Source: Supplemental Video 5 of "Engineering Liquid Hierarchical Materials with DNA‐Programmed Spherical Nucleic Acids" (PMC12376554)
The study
The authors coat gold nanoparticles with DNA to make spherical nucleic acids (SNAs). SNAs carrying four-branched DNA with self-complementary sticky ends are mixed in salt solution, where they gather into micrometre-sized bodies the authors call SNA droplets. They test the physical behaviour of these droplets and their response to light.

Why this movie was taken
It is part of the test of how droplets made with 5 nm gold particles respond to laser light. The gold absorbs most strongly near 520 nm, and a 561 nm laser was used. There are no cells here, only droplets in solution. It is a single-panel bright-field view on a confocal microscope, with no fluorescent marker shown; the droplets appear dark on grey. The white box marks the laser-exposed droplet. The printed clock runs from 0 min to at least 12 min; zero is probably the end of the laser exposure, but this is not stated. Scale bar 10 µm.

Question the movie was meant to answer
What do the laser-exposed droplet and its surroundings look like over the following minutes, and does anything change?

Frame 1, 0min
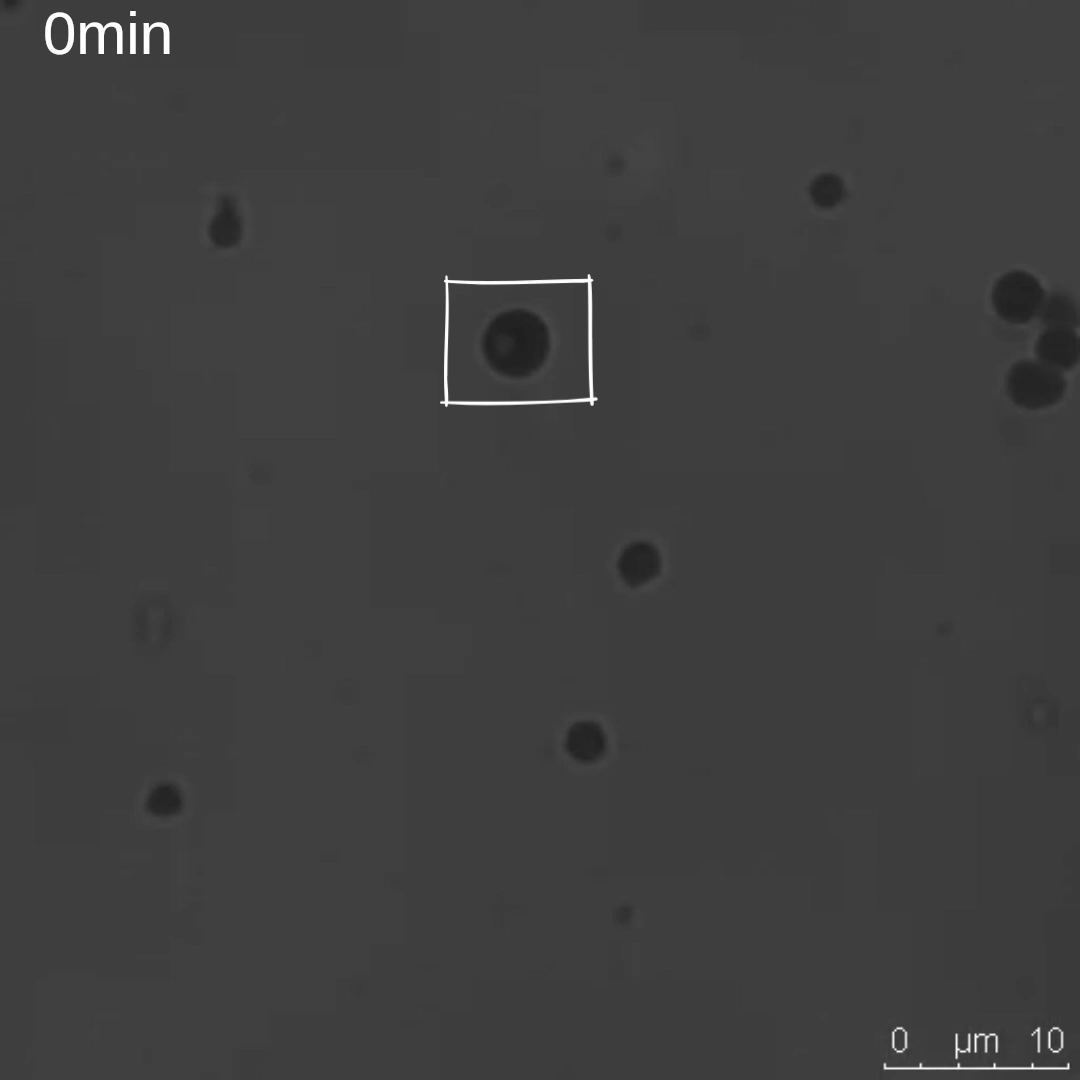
Each droplet is a dense network of DNA-coated 5 nm gold particles, held together by base pairing between the self-complementary sticky ends of their four-branched DNA. Salt screens the charge repulsion between the DNA backbones so that these short duplexes can form. Because each duplex is weak and, in similar DNA droplets, is thought to keep breaking and re-forming (PMC12928539), the network can flow, round up under surface tension and fuse. The laser hits only a small part of one droplet, so the movie asks whether the untouched network moves into the damaged spot. Gold also turns absorbed 561 nm light into heat, which could melt sticky ends locally.

At 0 min the boxed droplet is intact, about 3.5 µm across, round and sharp-edged, as expected if surface tension shaped it. A paler spot about 1 µm wide lies off-centre inside it. A companion fluorescence movie of this same field shows a dark, bleached spot in exactly that place, so the laser most likely made it. Bleaching a dye should barely change bright-field contrast, so the gold network there was probably also thinned by heat, though no pre-laser frame proves it. Unboxed droplets, mostly about 2 µm, have no such spot and serve as internal comparisons. Several touch in a cluster without having merged into one sphere, and one is teardrop-shaped, perhaps a stalled or slow fusion. Only a few faint, probably out-of-focus bodies surround the boxed droplet.

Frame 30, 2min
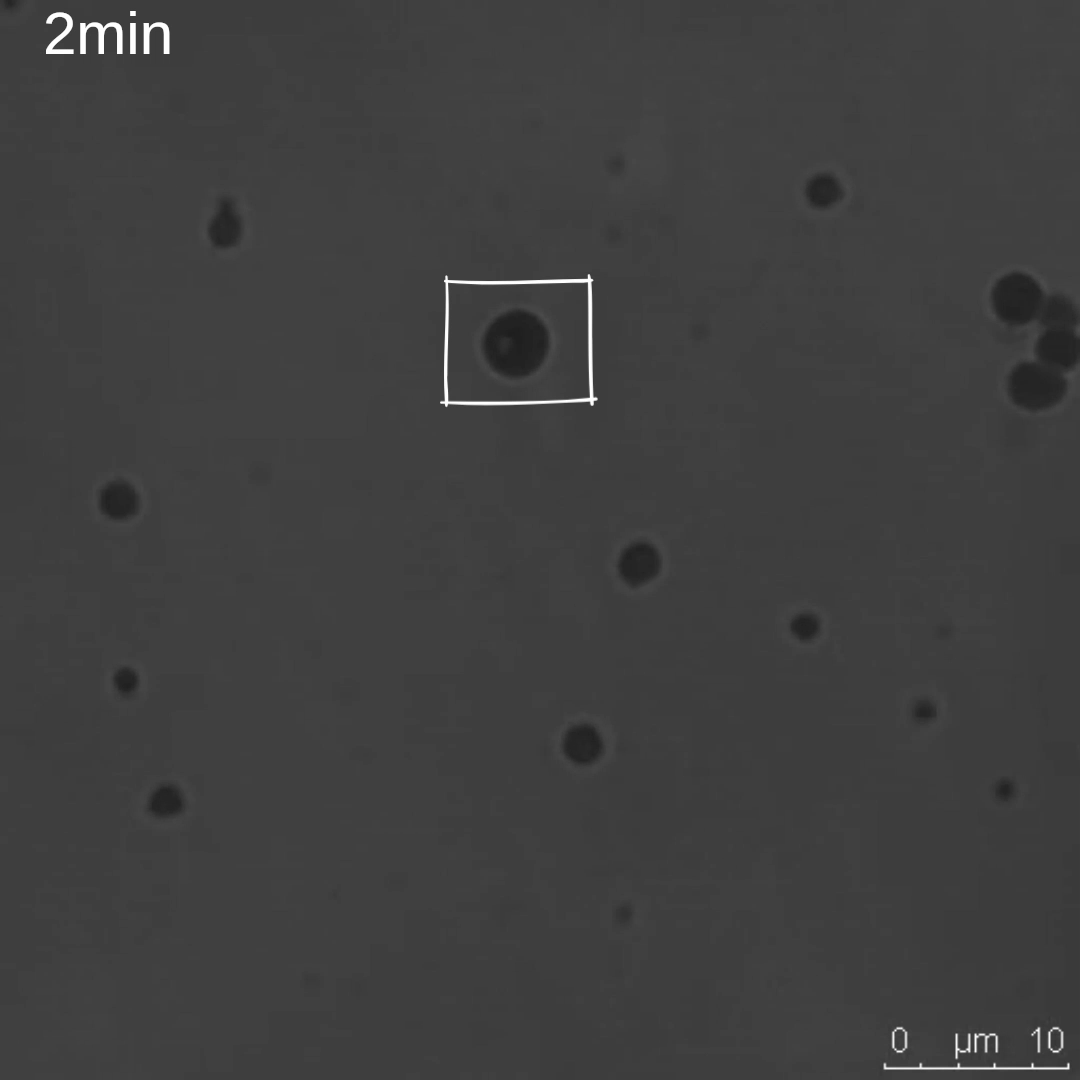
The laser-exposed droplet has begun to repair its spot from within. The paler area shrinks by roughly a third, mostly from its rim, while its centre stays almost as pale, as expected if neighbouring network creeps inward by breaking and re-forming sticky ends. The bleached spot in the companion fluorescence movie brightens over the same minutes. The droplet keeps its roughly 3.5 µm outline, so there is no sign of continuing melting or large-scale loss of particles.

Meanwhile, five droplets about 1–2 µm across join the imaged plane, two within the first minute and the rest later. They probably settled from the solution above, since gold makes them dense. They are already round and near full size, many micrometres from the exposed droplet, and two faint out-of-focus rings vanish as the first two arrive nearby. The largest newcomer then shifts about 4 µm, as a droplet not yet anchored to glass would. The scene is refreshed only about once a minute, so sudden appearance alone cannot exclude fast growth from laser-released particles; the distance, the rings and the later drift make that the weaker explanation.

The clustered droplets remain unfused and the teardrop has not rounded up, so these networks relax slowly or are pinned to the glass.

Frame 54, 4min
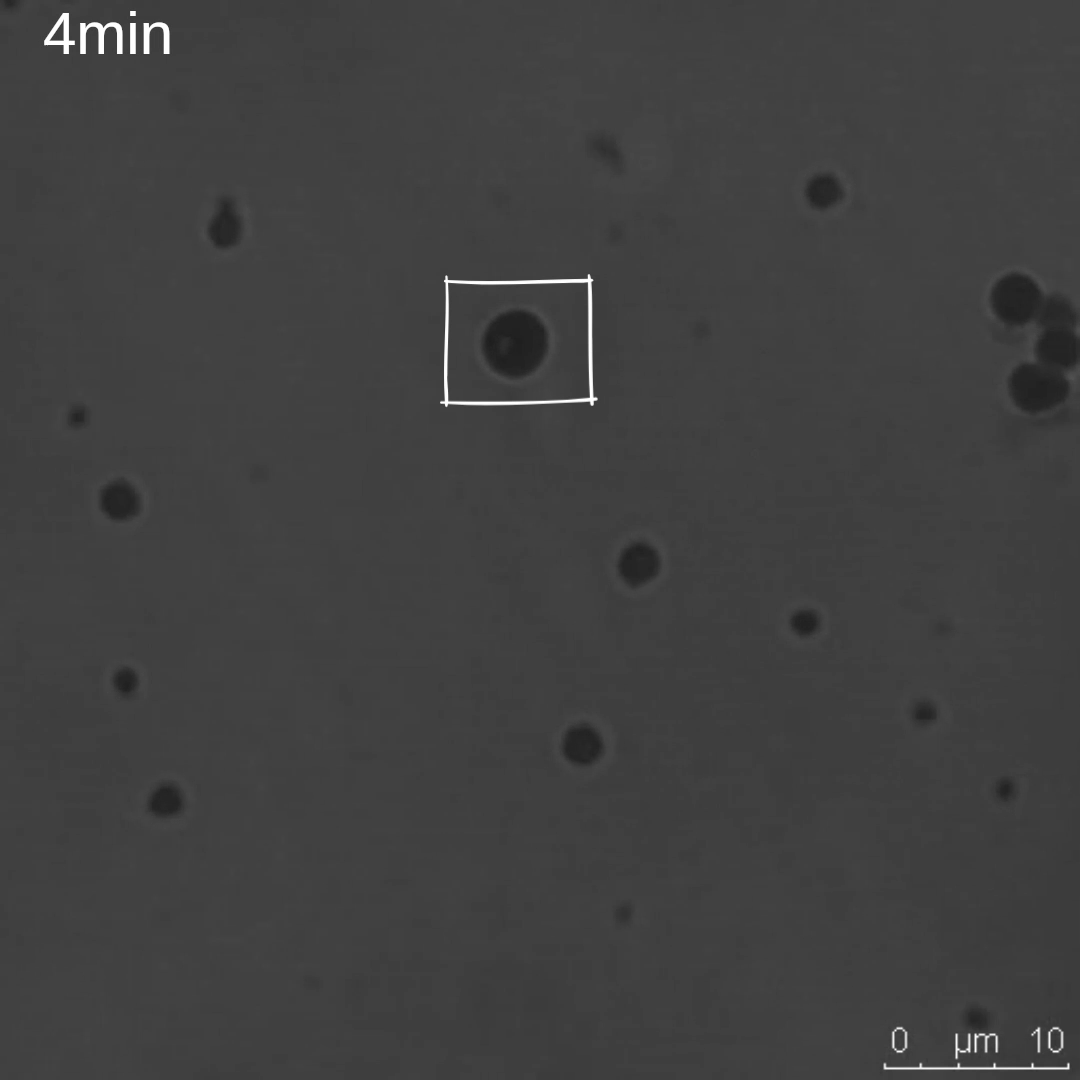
The exposed droplet's network is still closing its spot while keeping its size and round edge. The spot has now lost about a quarter of its starting contrast and about half its area, and the bleached spot in the companion fluorescence movie has also brightened further. Neighbouring droplets stay equally sharp over these minutes, so focus is a poor explanation. Slow inward exchange of DNA-gold particles fits better: the network is mobile, but takes minutes to move a fraction of a micrometre.

Arrivals continue late in the interval, again away from the exposed droplet. A roughly 1 µm droplet appears about 24 µm away, after a faint ring a few micrometres from its final position vanishes. This supports settling, with the ring probably the same droplet while still above focus. A second, blurred droplet appears over 40 µm away, too far for the laser spot to be an obvious source. About 12 µm from the exposed droplet, a faint body becomes darker and elongated, perhaps because another has drifted over or against it.

The teardrop and cluster still have not fused, although one clustered droplet looks more two-lobed, possibly after turning slightly.

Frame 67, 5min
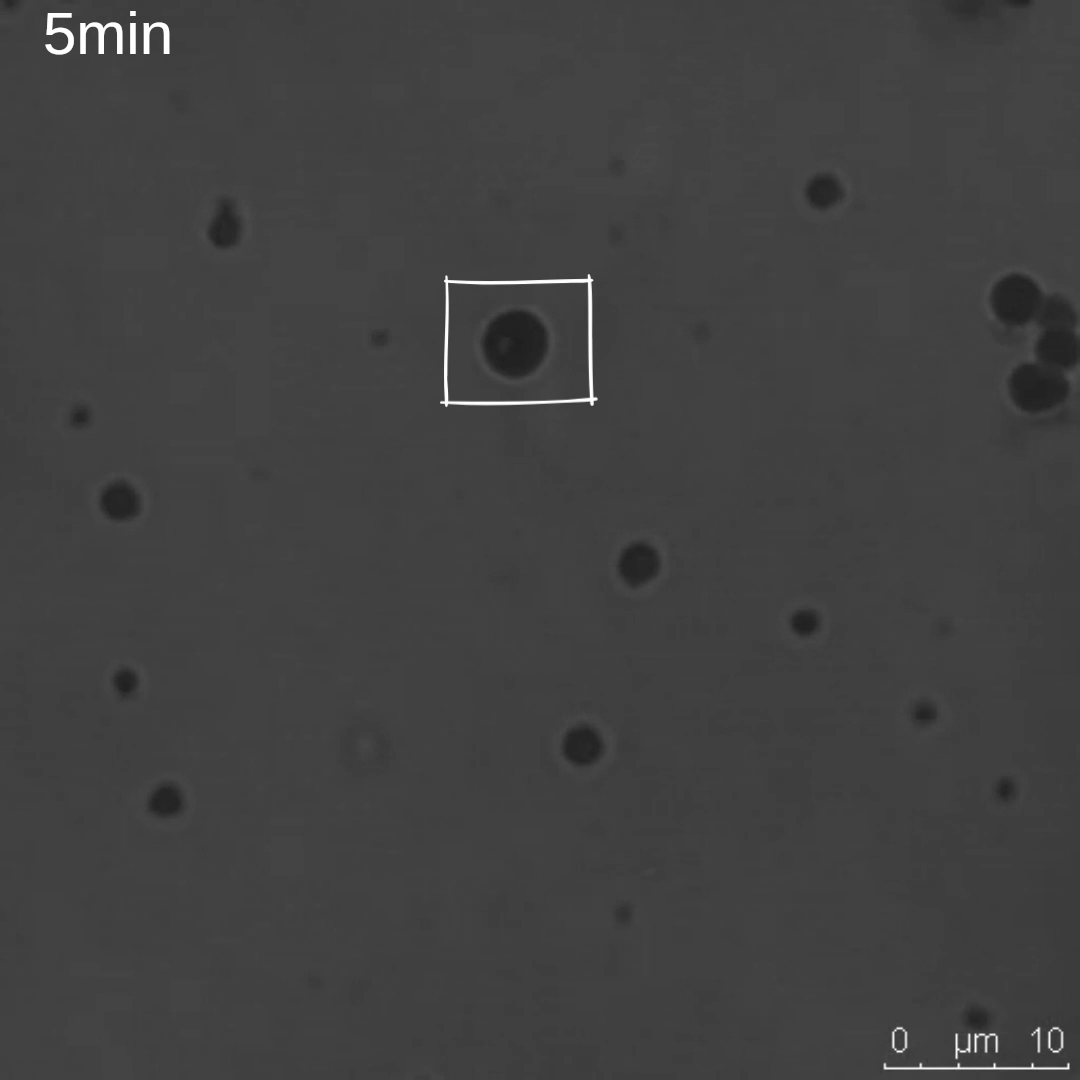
The exposed droplet's DNA network stays intact, and its spot shows little further closing over this single one-minute step, while the suspension around it keeps exchanging droplets with the imaged plane.

A faint body just under 1 µm across appears about 7 µm from the exposed droplet's centre, closer than the earlier arrivals. Re-pairing of laser-released particles is more plausible at this distance, but its neighbour loses no size, and in the companion fluorescence movie the body is compact and bright rather than dim like the bleached material. A small droplet drifting or settling into view is the simpler reading. A faint ring more than 20 µm away is probably another droplet outside the focal plane, and blurred bodies also enter at the field's edge.

The elongated body about 12 µm away is now only a small, faint spot. Its visitor was therefore not firmly bound by sticky ends, and probably just passed by or left again.

The teardrop and cluster remain unfused.

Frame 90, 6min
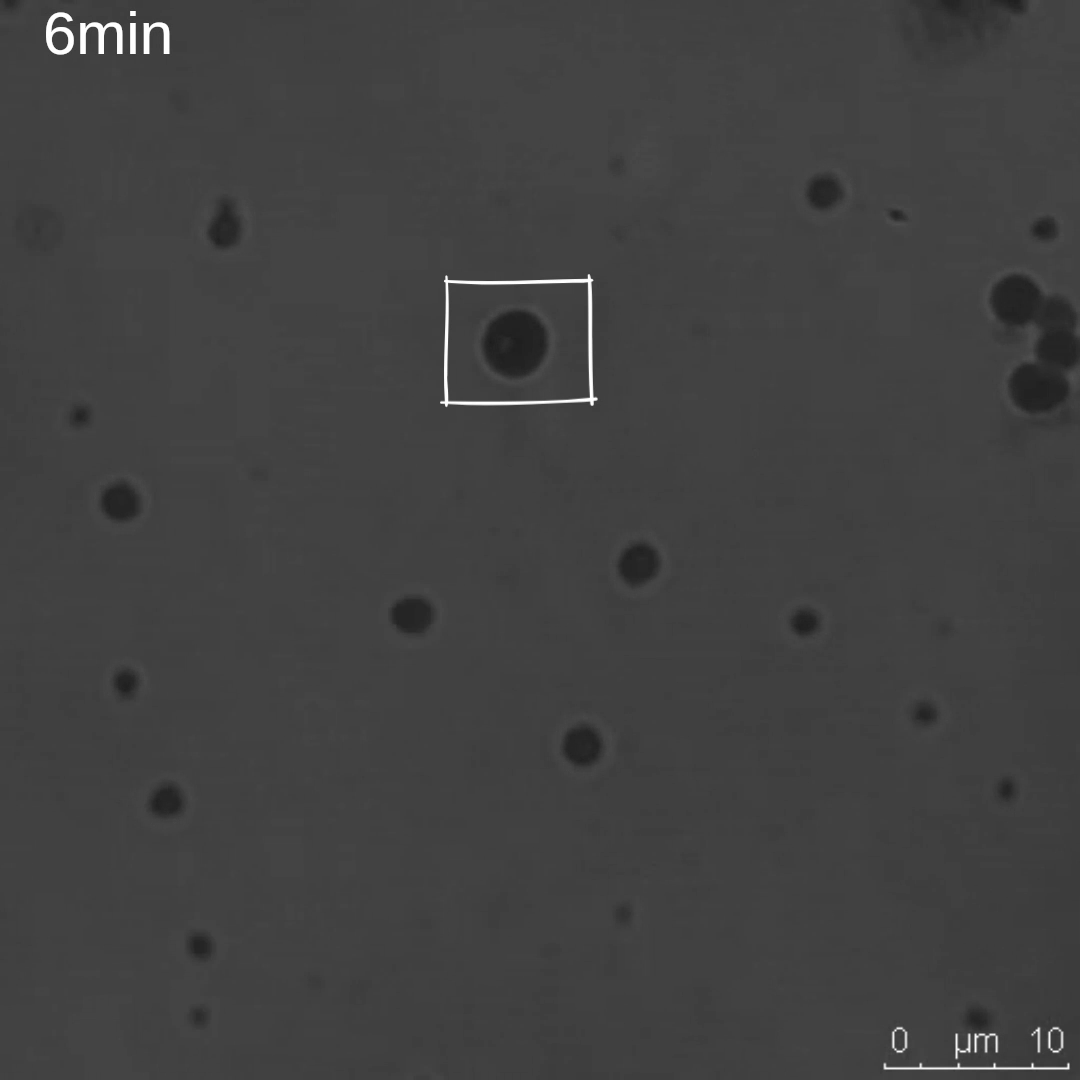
The exposed droplet's network keeps flowing into its spot: the paler area drops by about another quarter and its contrast falls to little more than half the starting value, while the droplet keeps its size and edge. The bleached spot in the companion fluorescence movie brightens in step, so this is exchange within the droplet rather than loss to the solution.

Around it the suspension keeps delivering mobile droplets. The small body about 7 µm away is now gone. It never visibly grew or touched its neighbour, so it was probably a loose droplet passing through focus, which further weakens re-pairing of released particles as its origin.

About 16 µm away, a droplet roughly 2.2 µm across is now in focus. The faint ring noted earlier vanished first, then a smaller, paler body appeared about 3 µm from the ring's position, and the full droplet appeared some 8 µm further on. This may be one droplet settling and drifting, its apparent size changing with focus, but separate droplets are possible.

Smaller bodies also appear well away, one near the cluster, along with a new out-of-focus ring. The cluster and teardrop remain unfused, so slow internal exchange has not been enough to reshape the resident droplets, or the glass pins them.

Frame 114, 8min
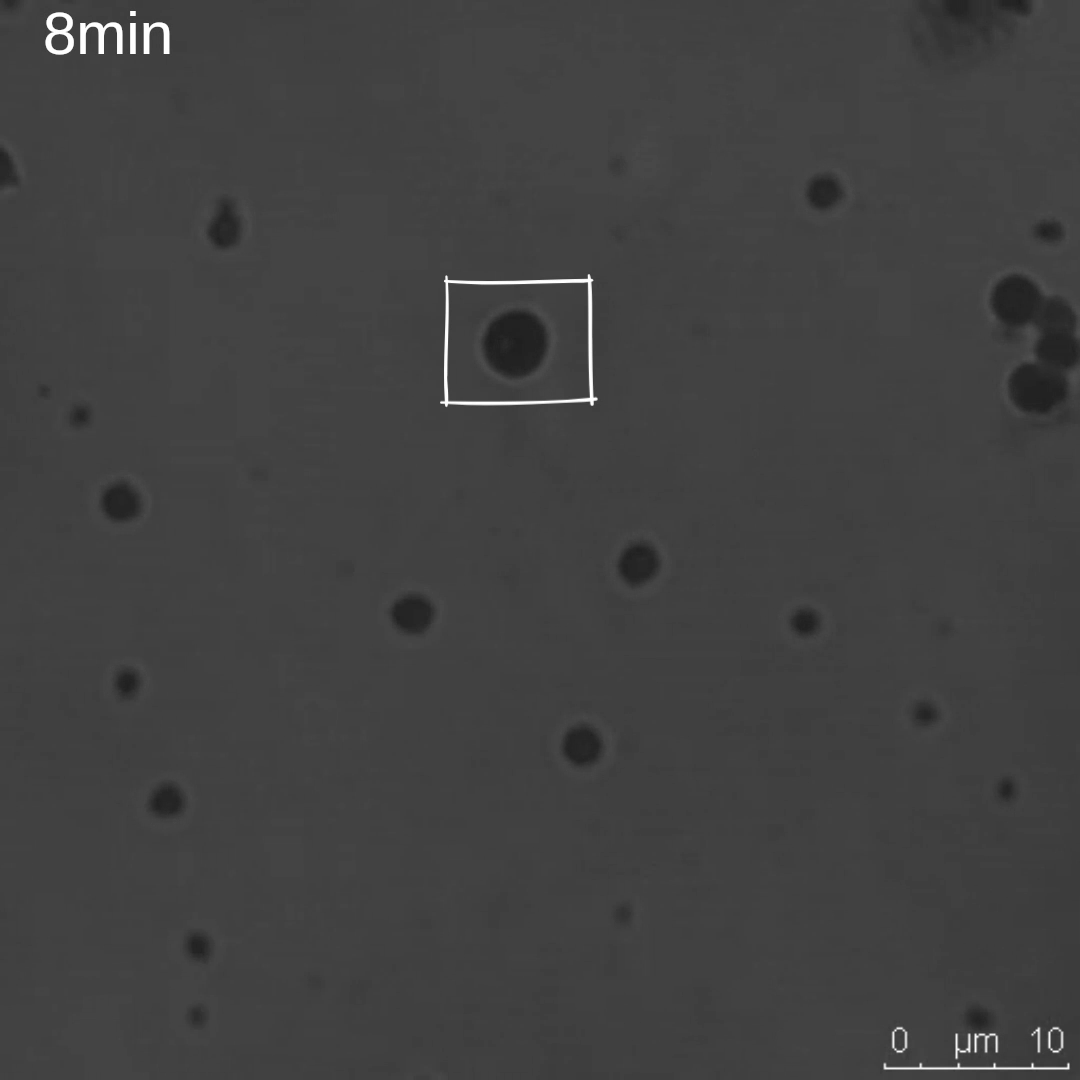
The exposed droplet's sticky-end network continues to refill its spot, whose contrast is now about 40% of its starting value and whose paler area is reduced to a small core. The droplet's outline holds, so the repair draws on its own mobile network. Fluorescence in the companion movie is recovering at the same place, although slight blurring of some droplets means focus could add a little to the fading from now on.

Mobile droplets keep redistributing around it, mostly in one step around 7 min. The out-of-focus ring beyond the teardrop disappears as a dark body appears at the field's edge, about 4 µm away. This again fits a droplet drifting into focus, although the edge cuts the body off and its identity is uncertain.

Above the cluster, a small droplet becomes elongated and stays so, just as a tiny dark body 8 µm away disappears. The two may have docked through sticky ends without fusing. However, a bright speck briefly visible some 6 µm from the lost body could be that body out of focus, and the droplet may simply have turned.

Two new faint bodies lie about 15 and 26 µm from the exposed droplet, so they do not point to it as their source.

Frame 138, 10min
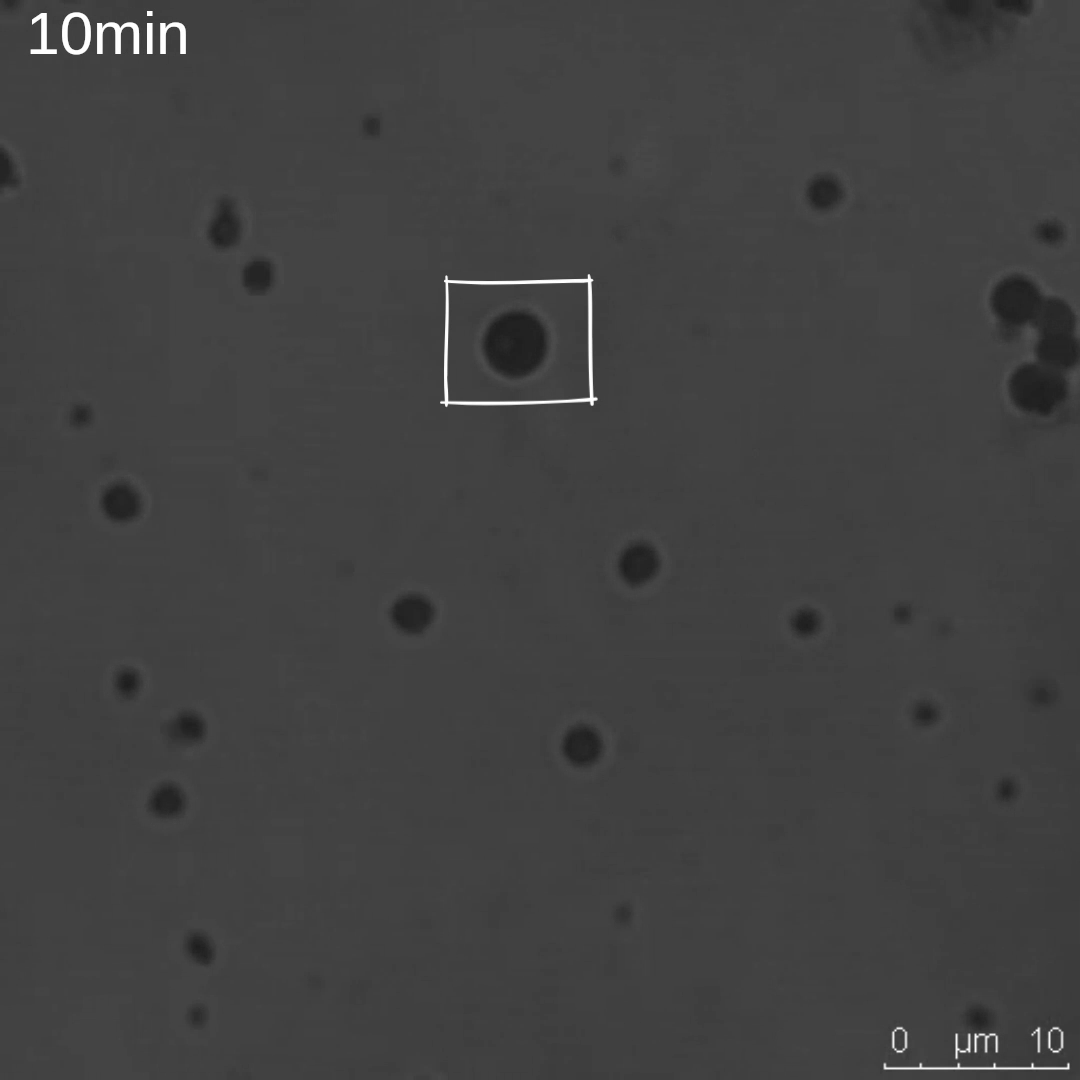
The exposed droplet has nearly healed its spot: only about a third of the starting contrast remains, while the size and edge hold. In the companion fluorescence movie the bleached spot has brightened close to the level of the rest of the droplet, as expected if unbleached DNA-gold particles have exchanged into it.

The suspension still delivers already assembled droplets. A faint ring about 3 µm across appears by 9 min more than 20 µm from the exposed droplet. It vanishes late in the interval as a blurred, uneven droplet appears about 4 µm away, probably the same droplet settling and drifting. Another, about 1.8 µm across, arrives near the teardrop without touching it, and smaller bodies appear elsewhere, none closer than about 14 µm to the exposed droplet. One of these is blurred here but sharp in the fluorescence movie, which suggests that it is still floating at a different height from the droplets resting on the glass.

A resident droplet far from the laser site becomes elongated, and fluorescence shows a small, brighter body against it, so a visitor touching or overlapping it fits better than turning. The cluster and teardrop remain unfused.

